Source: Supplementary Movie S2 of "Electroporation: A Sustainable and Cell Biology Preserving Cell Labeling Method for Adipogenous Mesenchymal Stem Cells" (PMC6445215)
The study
The authors introduce marker DNA into primary human mesenchymal stem cells from adipose tissue (AD-hMSCs), by electroporation or lentiviral transduction, and test how well the label works for tracking and whether the procedure affects the cells.

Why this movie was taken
It shows cells electroporated with the plasmid pEGFP-N1 (EGFP under a CMV promoter), previously selected with G418, and now expanding in complete medium. The culture is a mix of EGFP-positive and EGFP-negative cells; green is EGFP fluorescence, so unlabelled cells are not seen. Single panel, incubator microscope, 40x objective. Images were taken every 2 min; the printed clock runs from 12:46:52 to 16:28:53 on 2015-09-24, so the 62 frames here average about 3.6 min apart. No scale bar is given.

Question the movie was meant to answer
How does the EGFP signal appear in these cells during expansion, and can individual cells be followed over time as they move or change shape?

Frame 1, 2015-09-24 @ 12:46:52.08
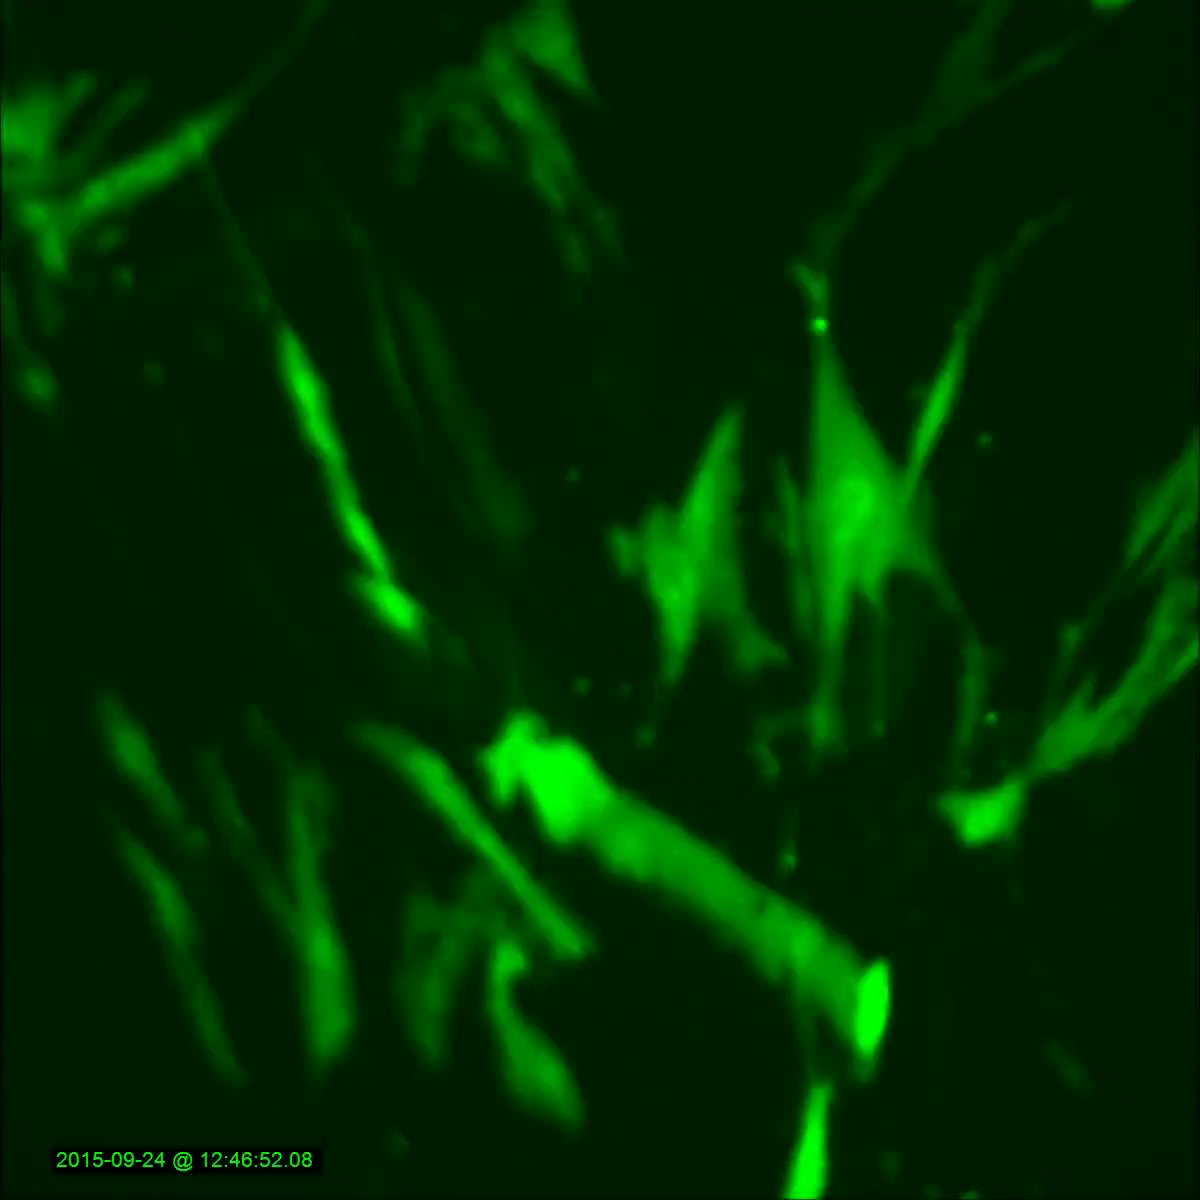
These are human mesenchymal stem cells from fat, adherent fibroblast-like cells that, in culture, grip the substrate through focal adhesions, push out actin-driven protrusions and pull their rear in by actomyosin contraction. Some carry pEGFP-N1, whose CMV promoter drives untagged EGFP. That protein diffuses through cytoplasm and usually nucleus, so it fills the cell and reports its outline and expression level rather than any structure. G418 should have enriched for cells holding the plasmid's resistance gene, but EGFP-negative cells remain; they are invisible here, so dark gaps may well be occupied. The movie tests whether the label is strong and steady enough to follow individuals as they move and reshape.

At the start the labelled cells are spread and polarised: many are slim spindles, while others are broad and several-pointed, with long thin processes that are probably trailing tails or exploratory extensions. The cells lie out of focus, so their true edges and fine processes cannot be judged. EGFP brightness differs widely between cells, as expected if plasmid copy number, integration site and promoter silencing vary, although thicker cell regions also look brighter. The brightest, a long broad cell, is most intense at its two ends, perhaps where cytoplasm is thick or other cells overlap it. No cell is clearly rounded for mitosis, and one frame cannot show direction of migration.

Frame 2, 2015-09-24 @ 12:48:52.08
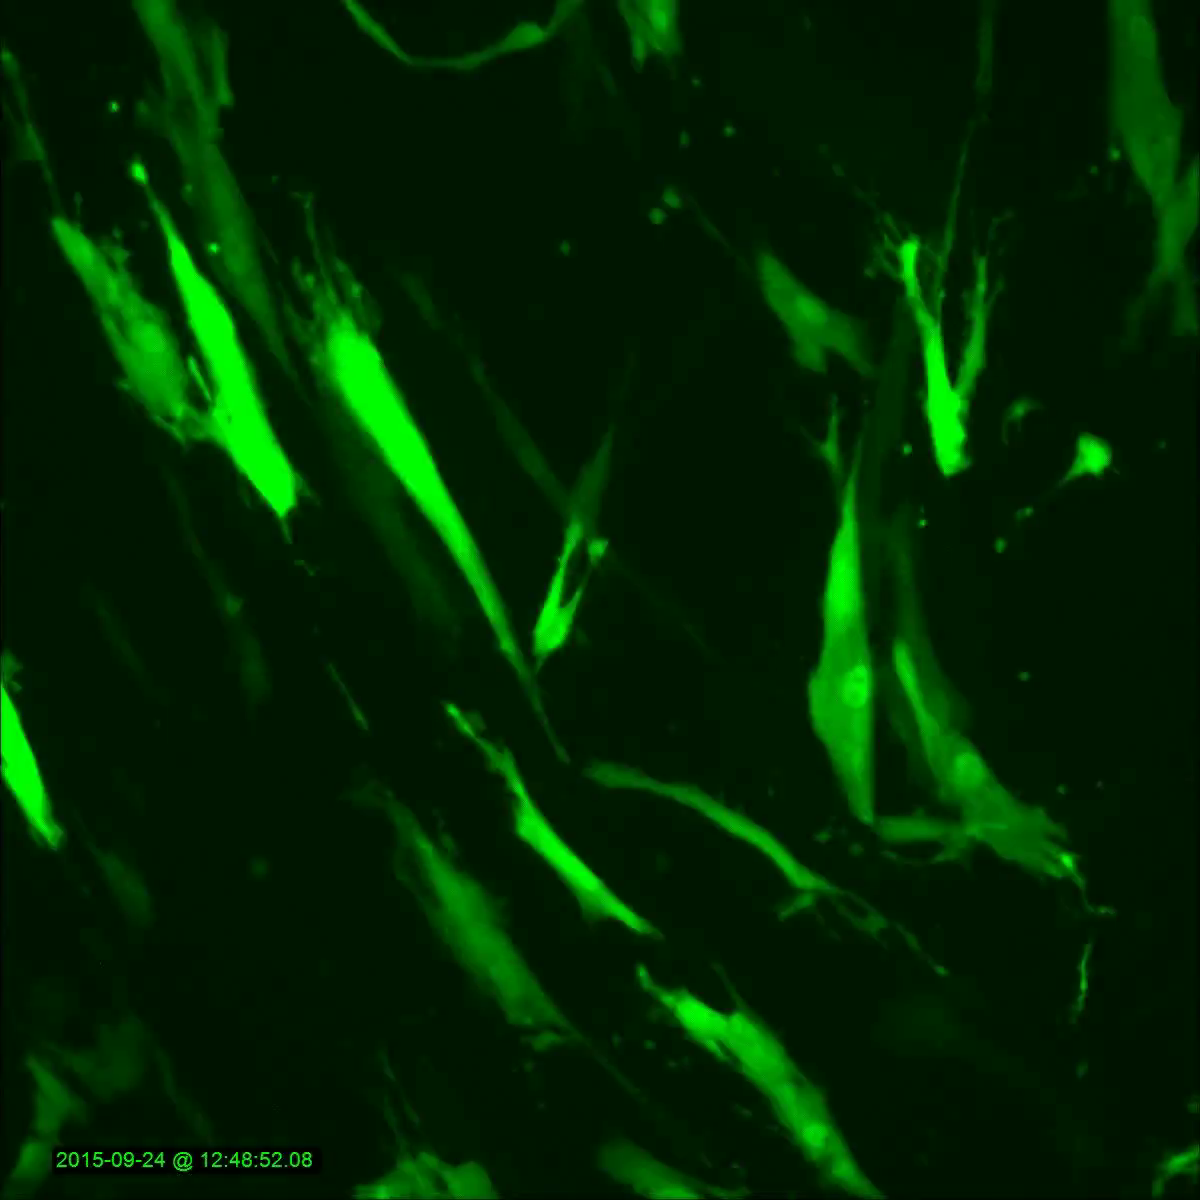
These cells cannot have rearranged this much in two minutes. MSCs in culture typically crawl at around a micrometre per minute or less, yet no labelled cell here can be matched to one in the opening frame. The microscope has most likely moved to another field and refocused, so this interval says nothing about migration, division or a change in EGFP expression, and individual tracking has to start again here.

Sharper focus now resolves the edges of the cells. Many spindles lie roughly parallel, as MSCs and fibroblasts often do when crowded neighbours steer one another, perhaps including unlabelled cells. Several cells end in tufts of fine, branched strands, probably retraction fibres still anchored at old adhesions, though a still image cannot exclude exploratory protrusions. A few dimmer cells show a rounder, brighter spot in the cell body, probably the nucleus, which EGFP is small enough to enter.

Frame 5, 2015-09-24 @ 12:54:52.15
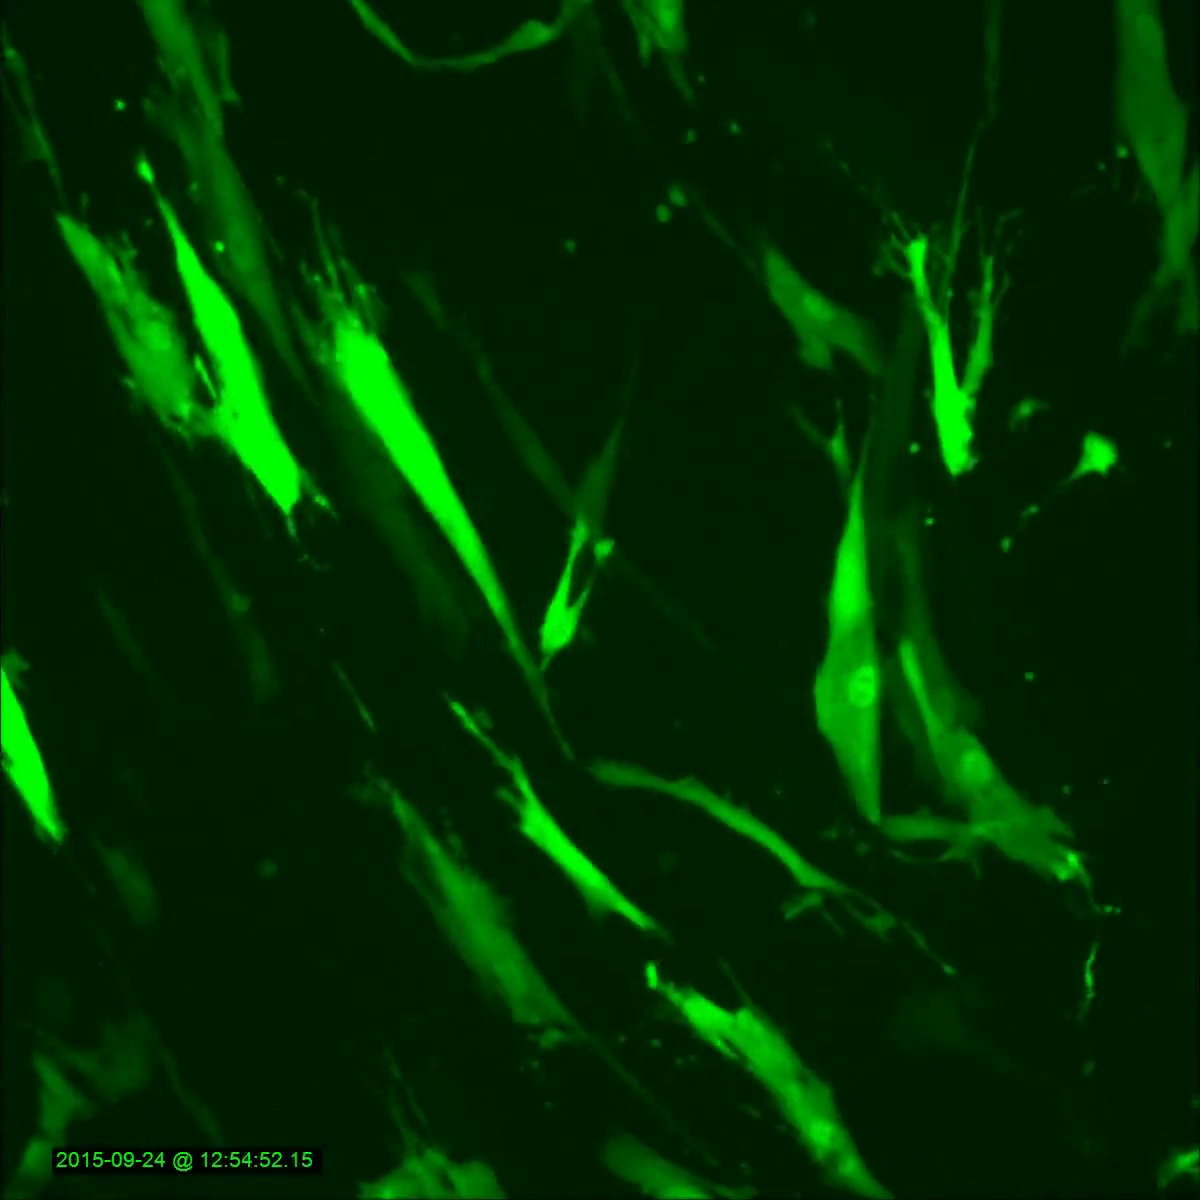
Over these six minutes the cells hold their adhesions and general shapes while reworking small parts of their edges. Every prominent labelled cell can be matched, so EGFP now supports individual tracking. Cells and debris shift together by a small, similar amount, which points to stage drift rather than migration.

The clearest activity is at the blunt lower end of the bright spindle on the left of the parallel group. A short side protrusion lengthens step by step and gains a bright tip, probably through local actin polymerisation, although the cell body does not follow it yet. The lower spindle's tapered upper end becomes a compact bright knob, perhaps as cytoplasm is pulled into a retracting tip; sharper focus may exaggerate this. The branched tufts mostly persist, consistent with anchored retraction fibres but not proof of them.

In one spindle, the rounded spot now shows a darker interior detail, supporting a nucleus whose nucleolus contains less EGFP. Expression shows no clear change.

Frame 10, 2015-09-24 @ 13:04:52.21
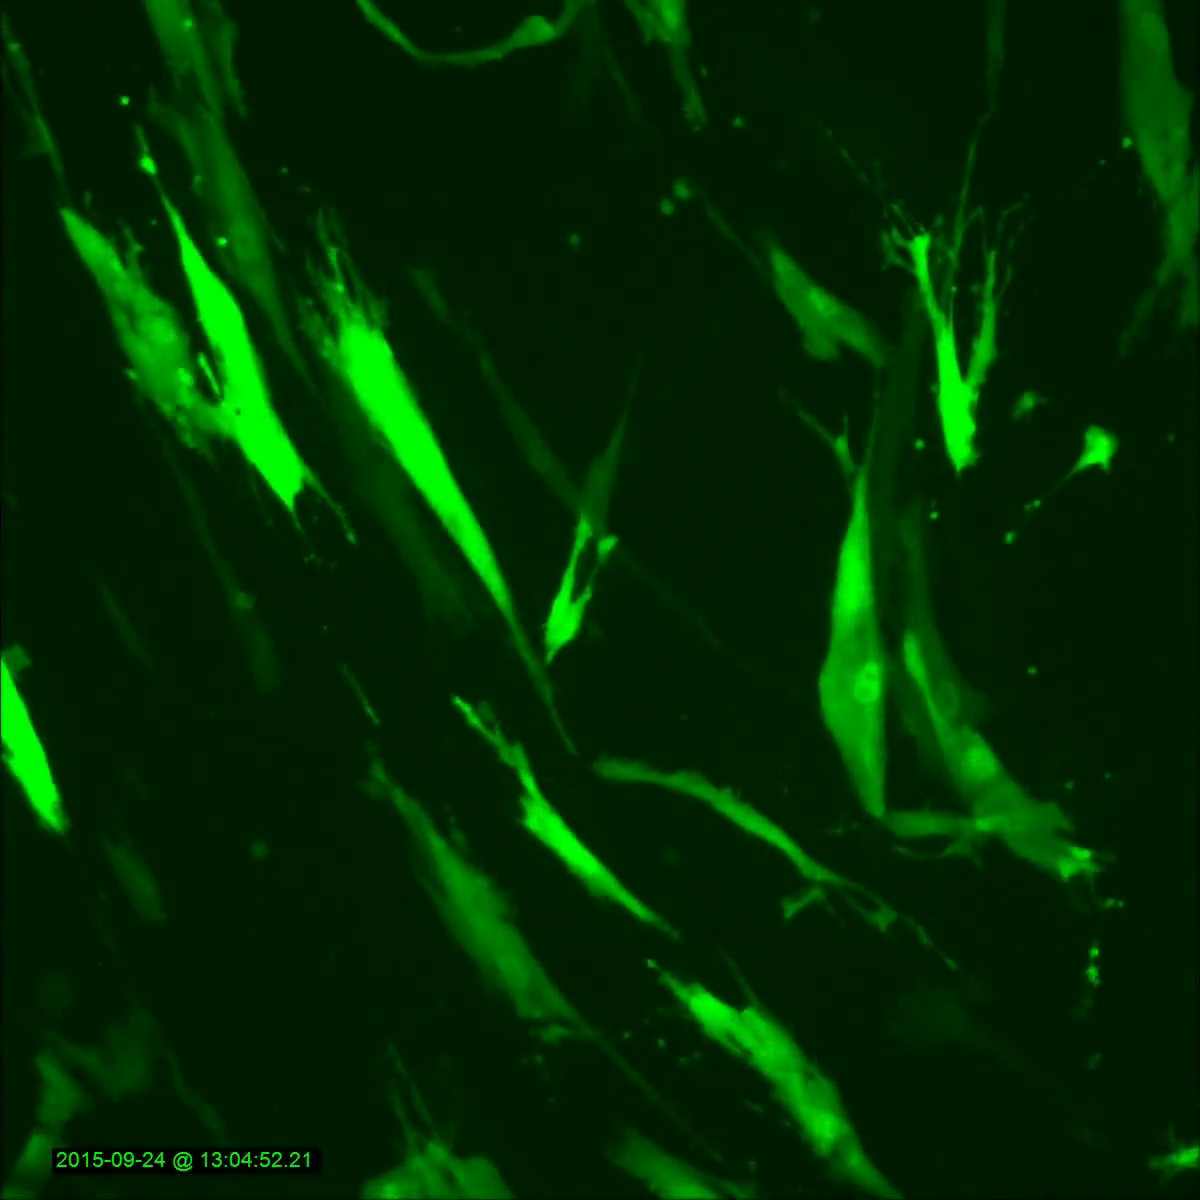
The cells continue to probe from their ends while their bodies stay put, so protrusion is still uncoupled from migration. At the lower end of the bright left spindle, the side protrusion has grown steadily into a long, thin process. Its opposite tip also extends a fine strand beyond its small knob. Activity at both poles suggests the cell has not committed to one front, probably because adhesions and tension along its length hold it in place.

The lower spindle's bright knob has thinned into a fine point. This weakens my suggestion of sustained retraction; cytoplasm may have drained back into the body.

Near the right-hand overlapping cells, a detached-looking strand breaks up into beads over these ten minutes. It is probably a stranded tail or retraction fibre whose membrane is becoming unstable. The pale cell beside the left spindle reshapes its lower edge, perhaps by ruffling. EGFP brightness remains broadly steady, and individuals remain traceable.

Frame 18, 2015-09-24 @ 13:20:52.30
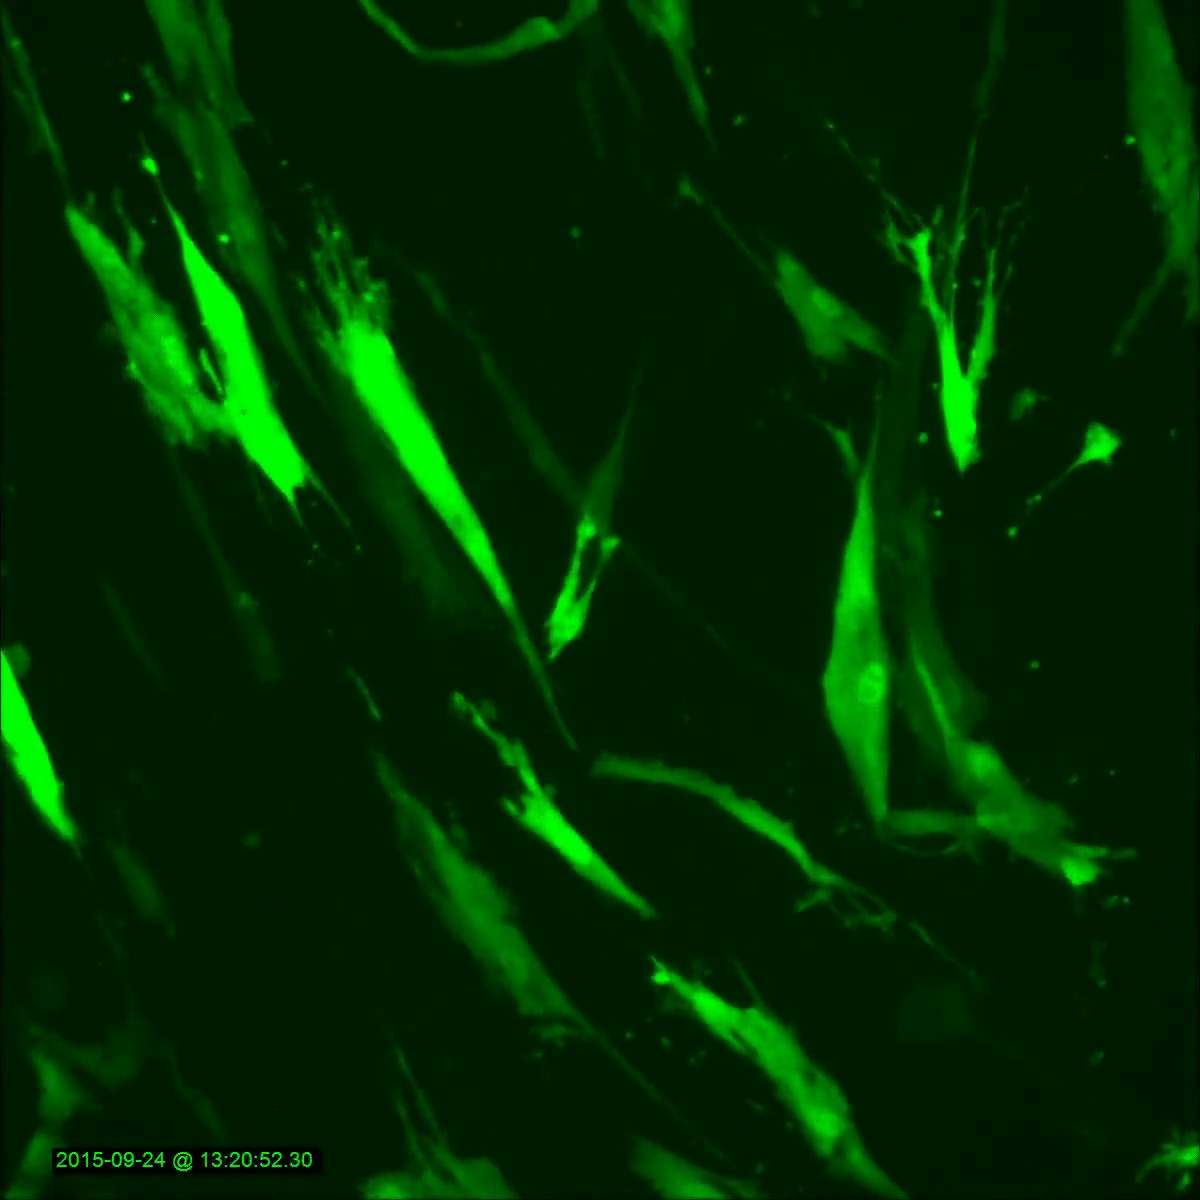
The cells are now pulling in some ends while extending others, so remodelling has become more one-sided in a few of them, though no cell body has clearly travelled. The clearest case is the short bright spindle in the middle of the parallel group. Its lower tip draws in steadily and more than stage drift explains, while finger-like side processes grow near its other end. That fits weakening adhesions and actomyosin contraction at one pole with actin-driven protrusion at the other, an early step that could lead to migration.

The bright spindle cut off by the left edge extends its lower end into a sharper tip. By contrast, the side process I followed on the bright left spindle thins and fades, so it was probably exploratory. The lowest spindle regains a bright upper knob, suggesting its tip alternates between filling and thinning.

Beside the right-hand overlapping cells, the beaded strand has largely faded, supporting its breakup, while the nearby cell end sends out new spikes.

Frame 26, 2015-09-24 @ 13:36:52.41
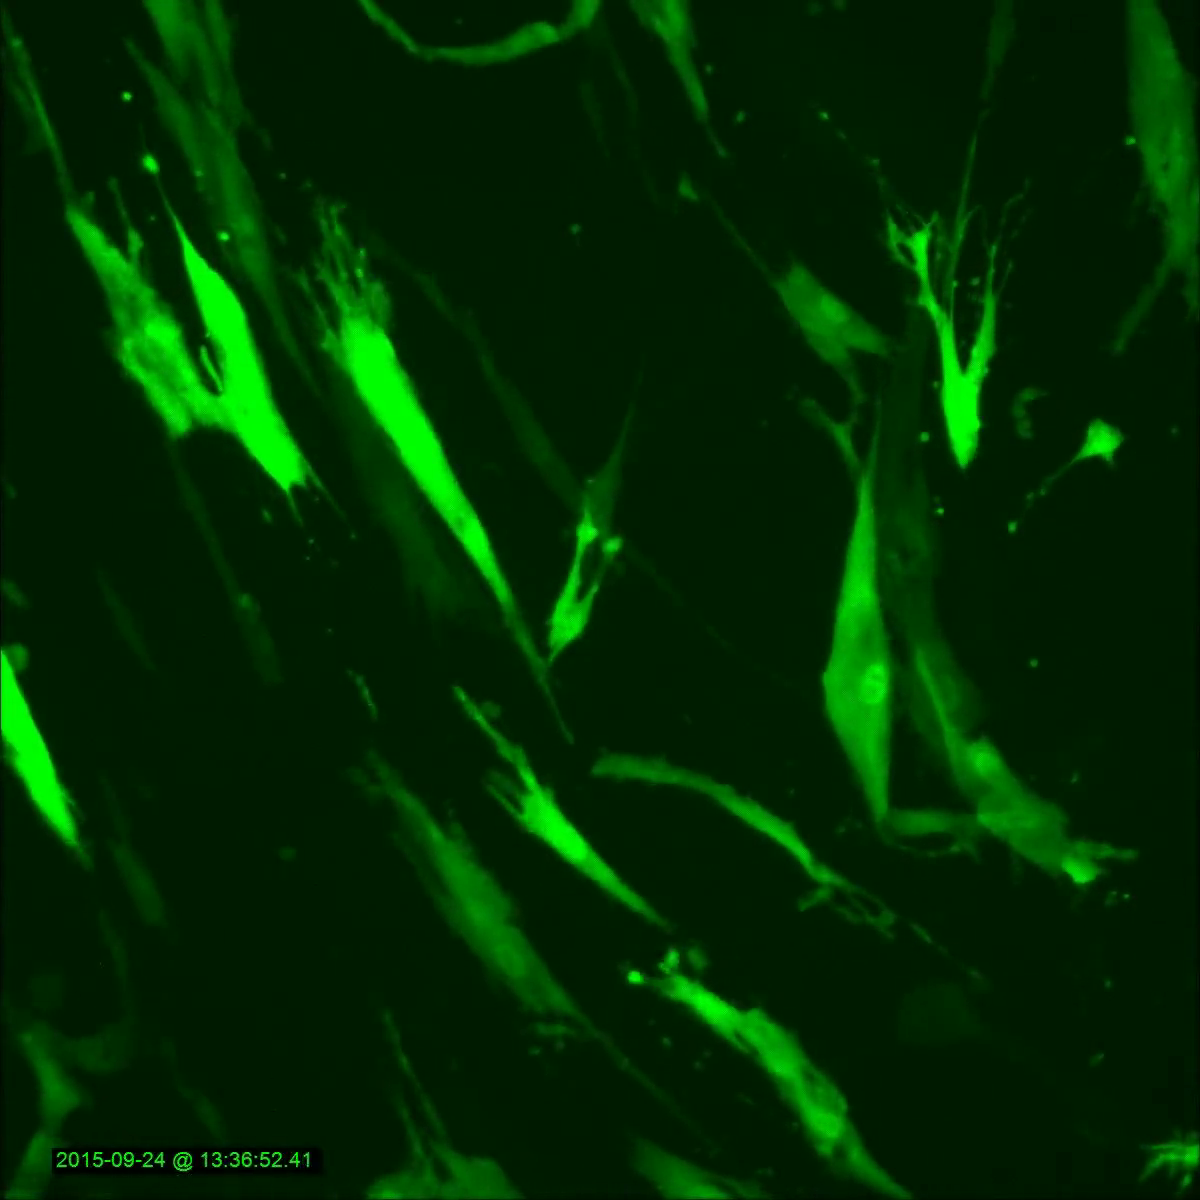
The cells keep switching each end between extension and withdrawal, still without clear travel of the cell body. The short bright spindle shows this best: its lower tip, which had been drawing in, now reaches out again, while the fingers near its other end lengthen. That weakens my suggestion of an early step towards migration; probing at both poles fits better.

The lowest spindle is the most dynamic. Its upper tip first pushes out a bright, blunt rod, which then gives way within minutes to separate rounded knobs around a narrower tip. This probably reflects pressure-driven blebbing or breakup of a retracting process; rounded knobs on one tip are not evidence of cell death.

The bright spindle cut off at the left edge keeps advancing its tip. Near the large right-hand spindle, a dimmer cell extends a corner towards that spindle's widening upper branch, but contact is uncertain. The pale cell beside the bright left spindle begins to change more deeply: its frayed lower edge smooths and draws up, and a bright rim forms around a darker oval, probably where cytoplasm is thickening or another cell's edge overlaps it. EGFP elsewhere stays steady enough to trace individuals.

